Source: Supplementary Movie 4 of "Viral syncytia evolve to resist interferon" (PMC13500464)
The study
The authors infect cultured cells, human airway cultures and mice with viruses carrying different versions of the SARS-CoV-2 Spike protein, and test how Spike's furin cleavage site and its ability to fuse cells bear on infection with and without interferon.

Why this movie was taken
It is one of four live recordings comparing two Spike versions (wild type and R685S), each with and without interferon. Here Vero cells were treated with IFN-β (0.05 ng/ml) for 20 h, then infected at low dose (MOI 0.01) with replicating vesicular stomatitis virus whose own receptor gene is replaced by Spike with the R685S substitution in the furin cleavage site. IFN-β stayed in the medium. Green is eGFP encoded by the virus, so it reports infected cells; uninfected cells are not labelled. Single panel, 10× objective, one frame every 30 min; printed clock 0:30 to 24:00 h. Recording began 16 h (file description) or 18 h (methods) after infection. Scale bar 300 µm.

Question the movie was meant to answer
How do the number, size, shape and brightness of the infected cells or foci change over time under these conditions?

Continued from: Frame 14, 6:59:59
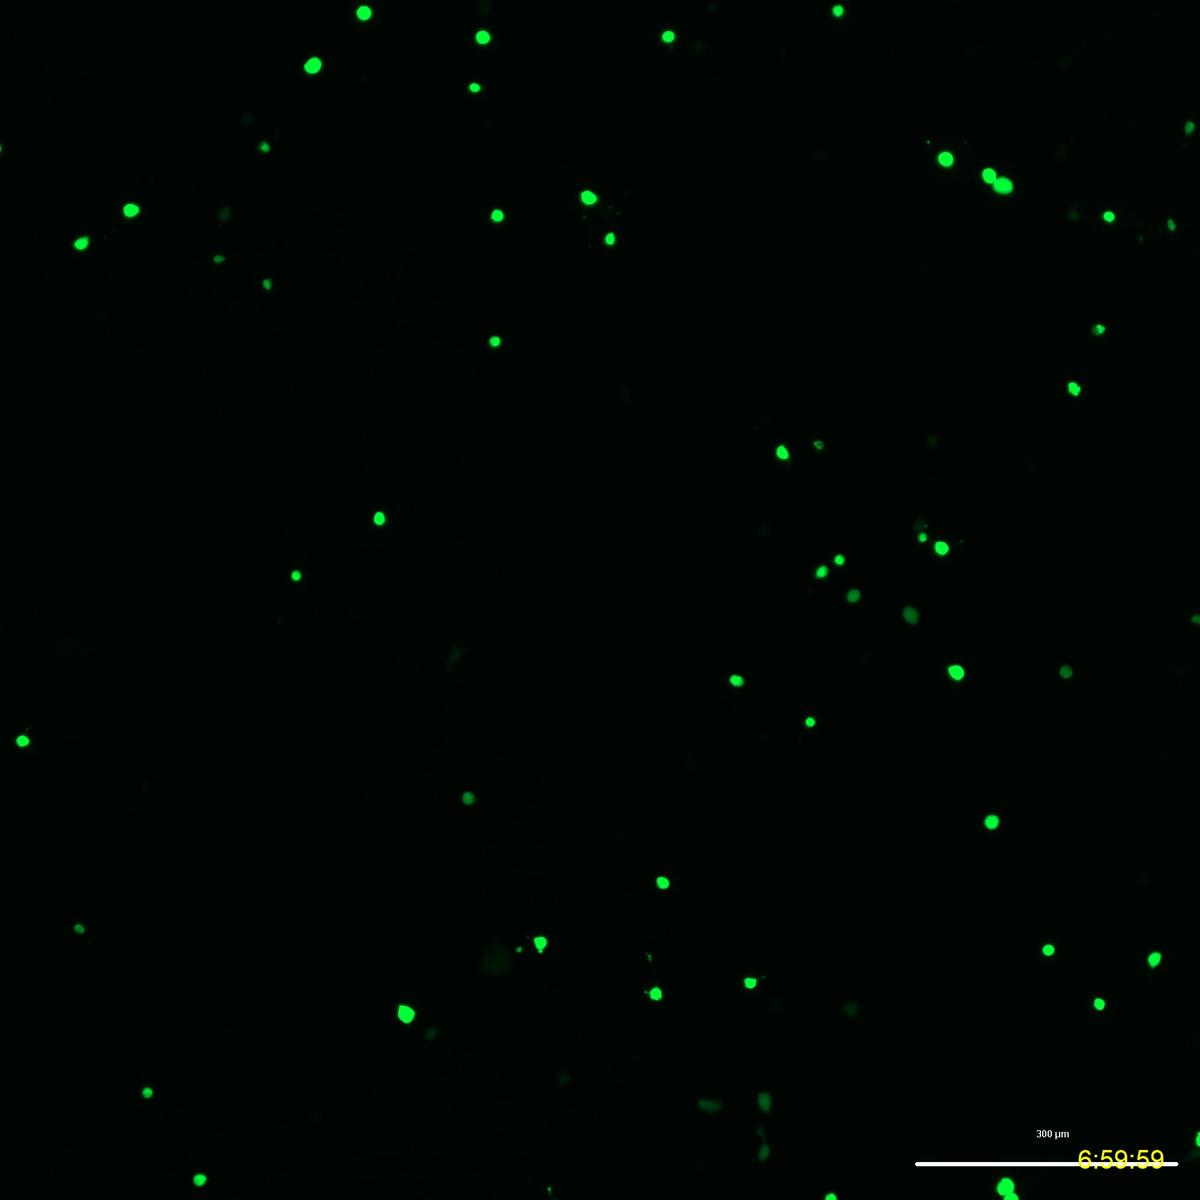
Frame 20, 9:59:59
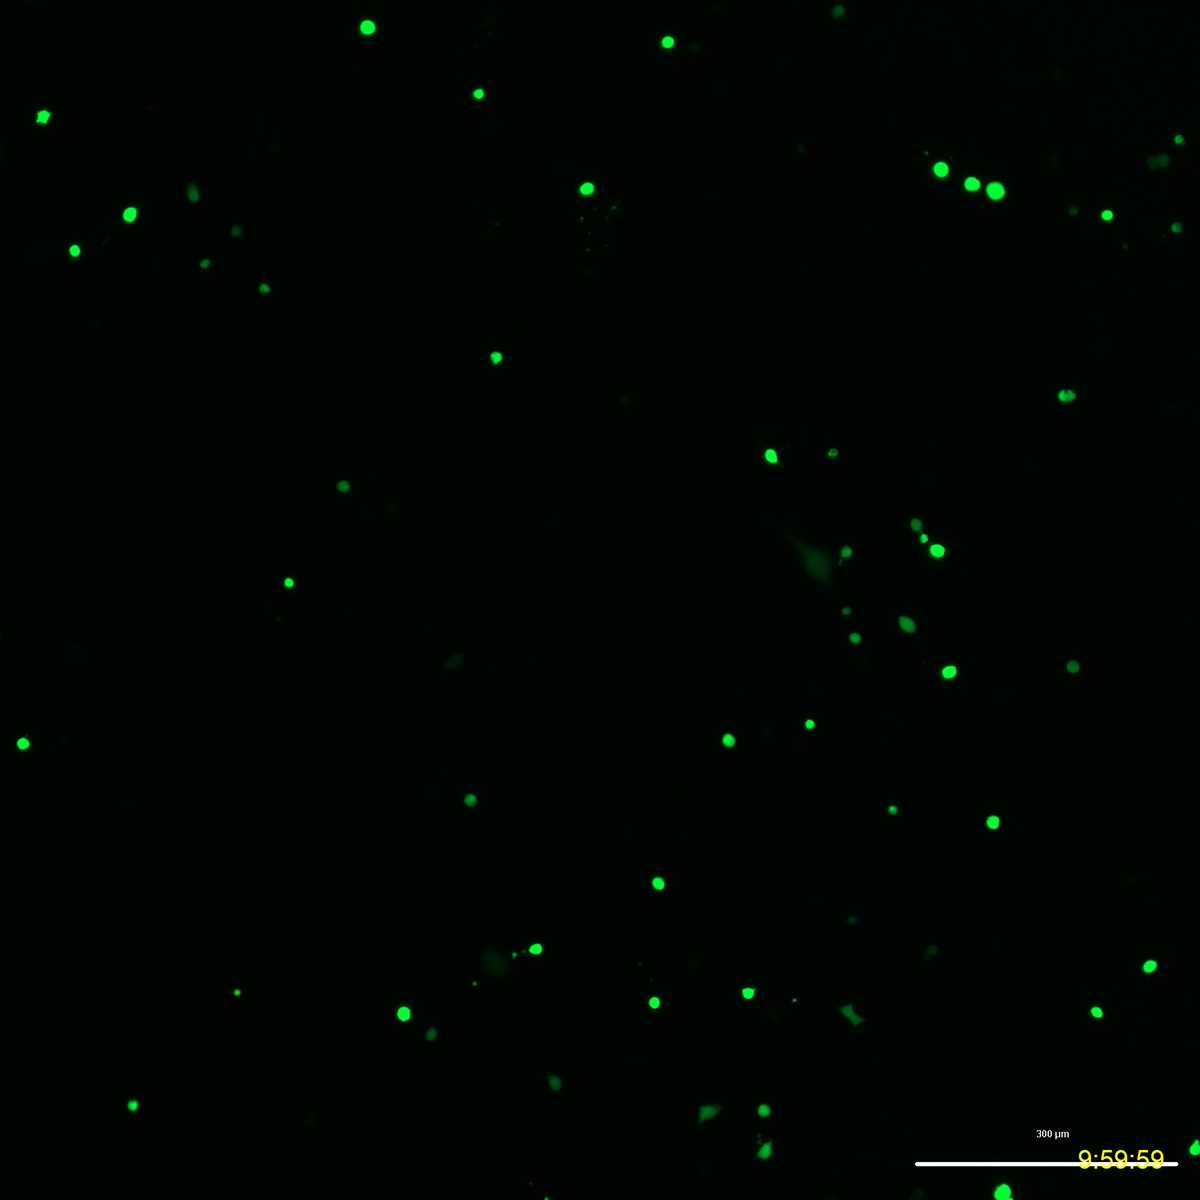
Infected cells keep dying at least as fast as new ones appear, so the foci still do not become plaques. The bottom cluster's three cells gain eGFP, two of them angular or spread, and a branched cell to their upper right brightens from near background. This gradual rise fits new viral gene expression that IFN-β has delayed but not stopped.

Several older bright cells at upper left and upper centre vanish within single half-hour steps, probably by detachment or lysis. One left of centre instead stays as a dimmer body, suggesting partial eGFP leakage. In the right-hand group, a dim cell separates into two small bodies, more likely fragmentation than division.

Beside that group's bright pair, a large, faint, tapered cell appears between 9:00 and 9:30 as the lower bright cell shrinks to a small remnant, then disappears. About nine-tenths of that cell's measurable eGFP is recovered in the tapered cell and remnant, and the step is several times faster than the half-hour gains of other new cells here. Coincident infection or leakage into the medium therefore fits poorly. The eGFP probably passed into a neighbour, by fusion or uptake of the dying cell, unless the round cell itself spread flat again. It is the best hint of fusion so far, but not proof. The trio's touching pair separates, confirming that they had not fused.

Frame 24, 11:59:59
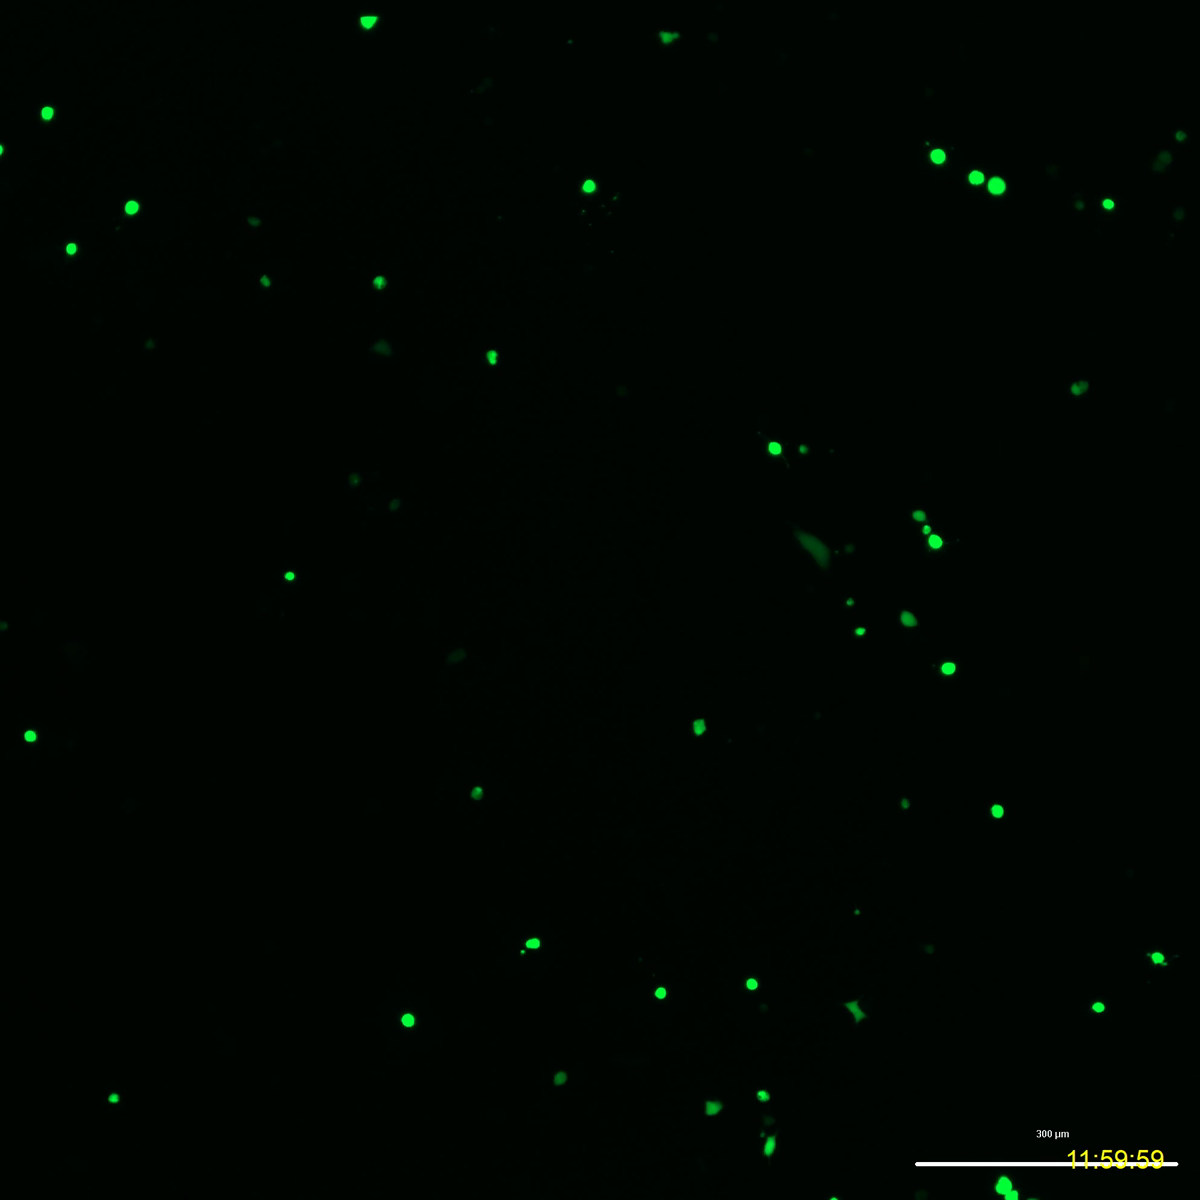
Infected cells now die faster than new ones appear, so infection thins out rather than building plaques. Dim cells right of the loose group fade over one to two hours, consistent with eGFP leaking through failing membranes. Two brighter cells, one below that group and one at lower centre, instead vanish within single half-hour steps, fitting lysis or detachment. So does the dim, spread lower-central cell, whose eGFP had stayed low for hours. Others are caught midway: the upper-central cell dims and becomes irregular, and a lower-right one sprouts small projections, probably apoptotic blebs.

Spread remains slight. The branched cell keeps gaining eGFP, a faint cell emerges between two members of the bottom cluster, and a faint angular one appears at upper left, as expected of early viral expression. A brighter round body nearby appears abruptly, so it probably drifted in.

The tapered cell persists, contracts and gains about a quarter more eGFP. Its remaining bright neighbour falls to a faint remnant around 11:30 without a matching jump in the tapered cell, so that neighbour probably leaked rather than fused. The steady gain instead suggests ongoing viral expression in the tapered cell. The trio's lower two cells approach again but keep separate outlines.

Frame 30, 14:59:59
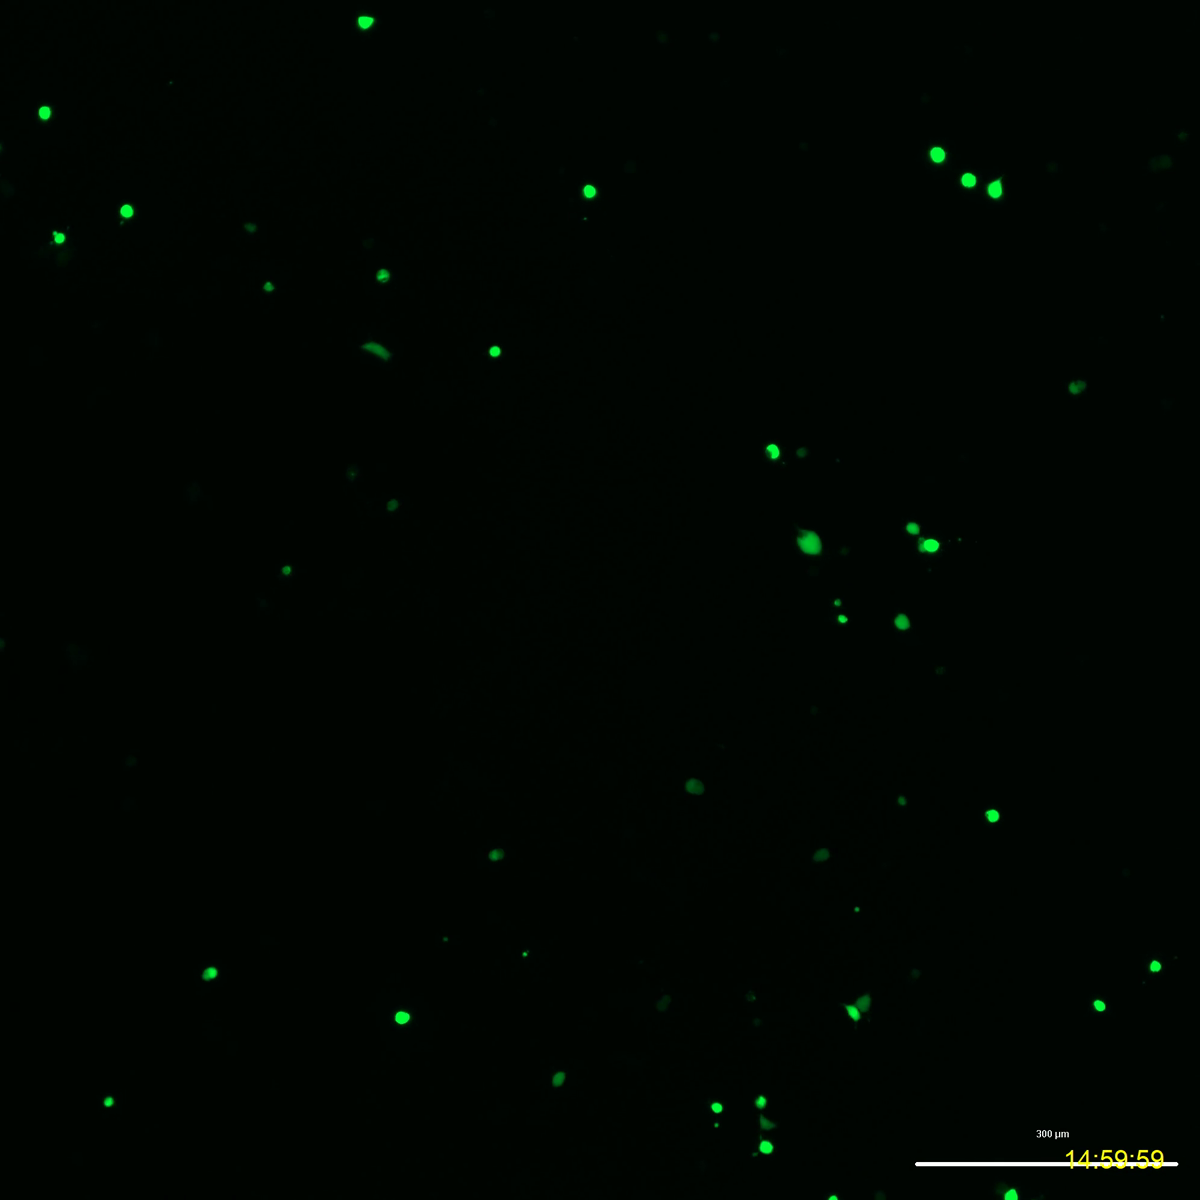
Viral expression is still rising in a few late-infected cells, while older ones die faster than they are replaced. The tapered cell, the branched cell and the faint angular cell at upper left all gain eGFP as they contract, following the usual course of infection at single-cell size. The tapered cell's eGFP more than doubles with no neighbour feeding it, so it must be expressing virus itself. It recruits no further neighbours, so if it did arise by fusion, no growing syncytium followed.

Two probable new infections emerge gradually from background over about 1.5 h: one touching the branched cell, the other about 170 µm away. The faint cell inside the bottom cluster also strengthens steadily as an angular cell between two older members. These positions fit short-range virion transfer, though limited fusion remains possible where cells touch.

Death again takes different routes. The bright cell below the loose group sprouts projections, probably blebs, then vanishes within half an hour. A lower-central cell becomes two-lobed and fades over two hours, fitting eGFP leakage. Another there disappears just as a similar bright body arrives far to its left, perhaps the same cell adrift. The trio's lower pair separates again, still unfused.

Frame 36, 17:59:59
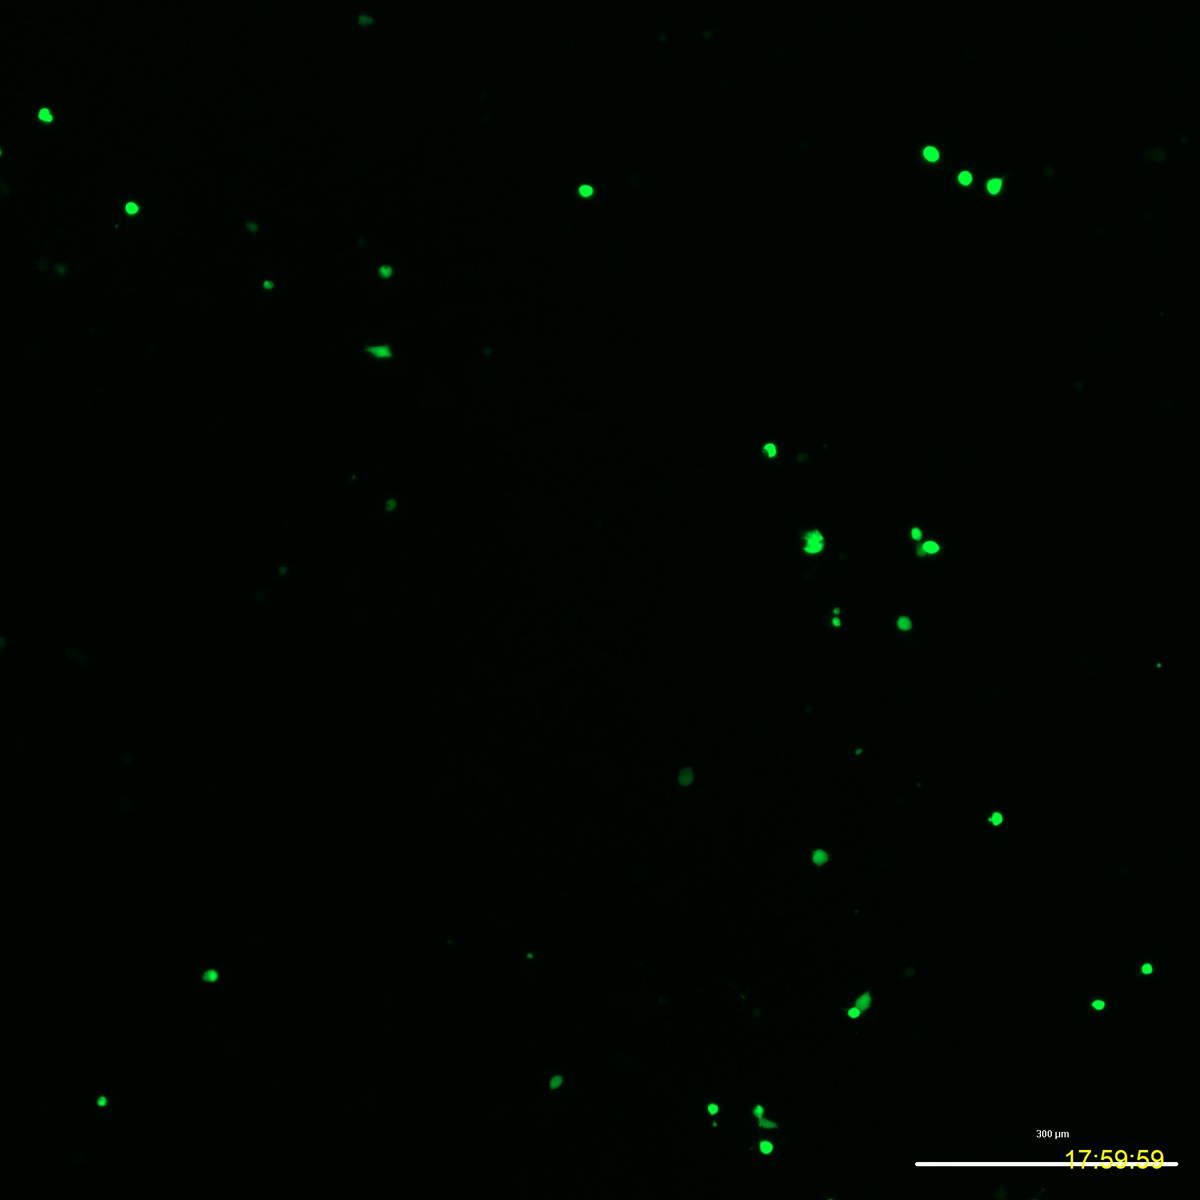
Cell death now clearly outpaces new infection: several infected cells disappear or dim, and I see no convincing new eGFP-positive cell. Membrane failure explains some of these losses. The round cell to the upper left of the loose group and the one at the top edge stay bright for hours; the first drops within half an hour, and the second over about an hour, to a faint remnant in place, as expected when soluble eGFP escapes. A bright lower-left cell instead falls to traces within half an hour, so detachment or near-complete lysis is possible.

The late-infected cells keep following the cytopathic course. The tapered cell brightens, then breaks into dense lobes, probably apoptotic blebbing, still without recruiting neighbours. The angular upper-left cell contracts and brightens, and the branched cell rounds up.

Both probable infections from the last interval gain eGFP, as does the angular cell in the bottom cluster, supporting ongoing viral expression. The one touching the branched cell remains dimmer with its own outline; fused cytoplasm should mix eGFP, so separate infection is now favoured. The trio is also unfused.

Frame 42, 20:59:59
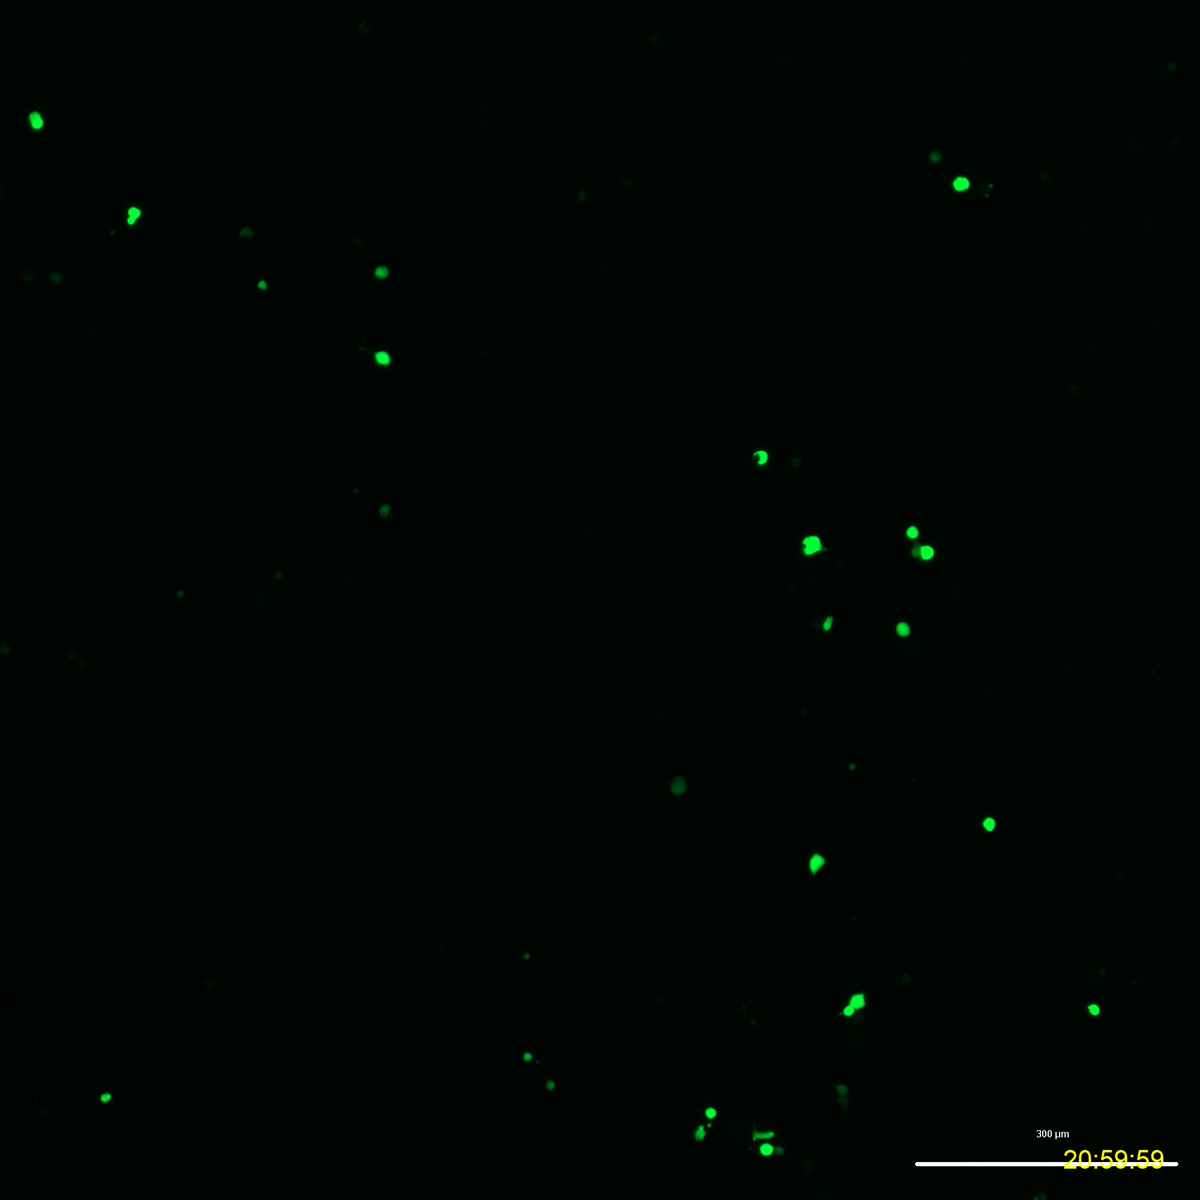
Cell death still outpaces spread. The trio now dies one cell at a time: its upper cell drops to a faint remnant within half an hour, and the right-hand one becomes irregular, then collapses into dim fragments by about 19:30, while the cell between them stays bright. Their membranes therefore fail independently, strong evidence that these long-time neighbours never fused. The upper-central cell also falls abruptly to a faint remnant, fitting eGFP leakage. Bright cells at lower left and lower right are lost too, and a dim bottom cell breaks into two small bodies, probably apoptotic.

Late infections mature. The angular upper-left cell rounds and brightens, as does the isolated lower-central one. The branched cell's neighbour contracts to similar brightness, but a notch still separates them, so its own viral expression remains likelier than fusion.

Local spread also resumes at the bottom. From about 19:00 one faint, diffuse cell between that pair and the bottom cluster gains eGFP steadily, as a new infection would. By 21:00 fainter signals have emerged below the cluster, beneath the pair and at the bottom edge, probably further new infections. A body appearing in the cluster as another vanishes about 60 µm away is probably drift.

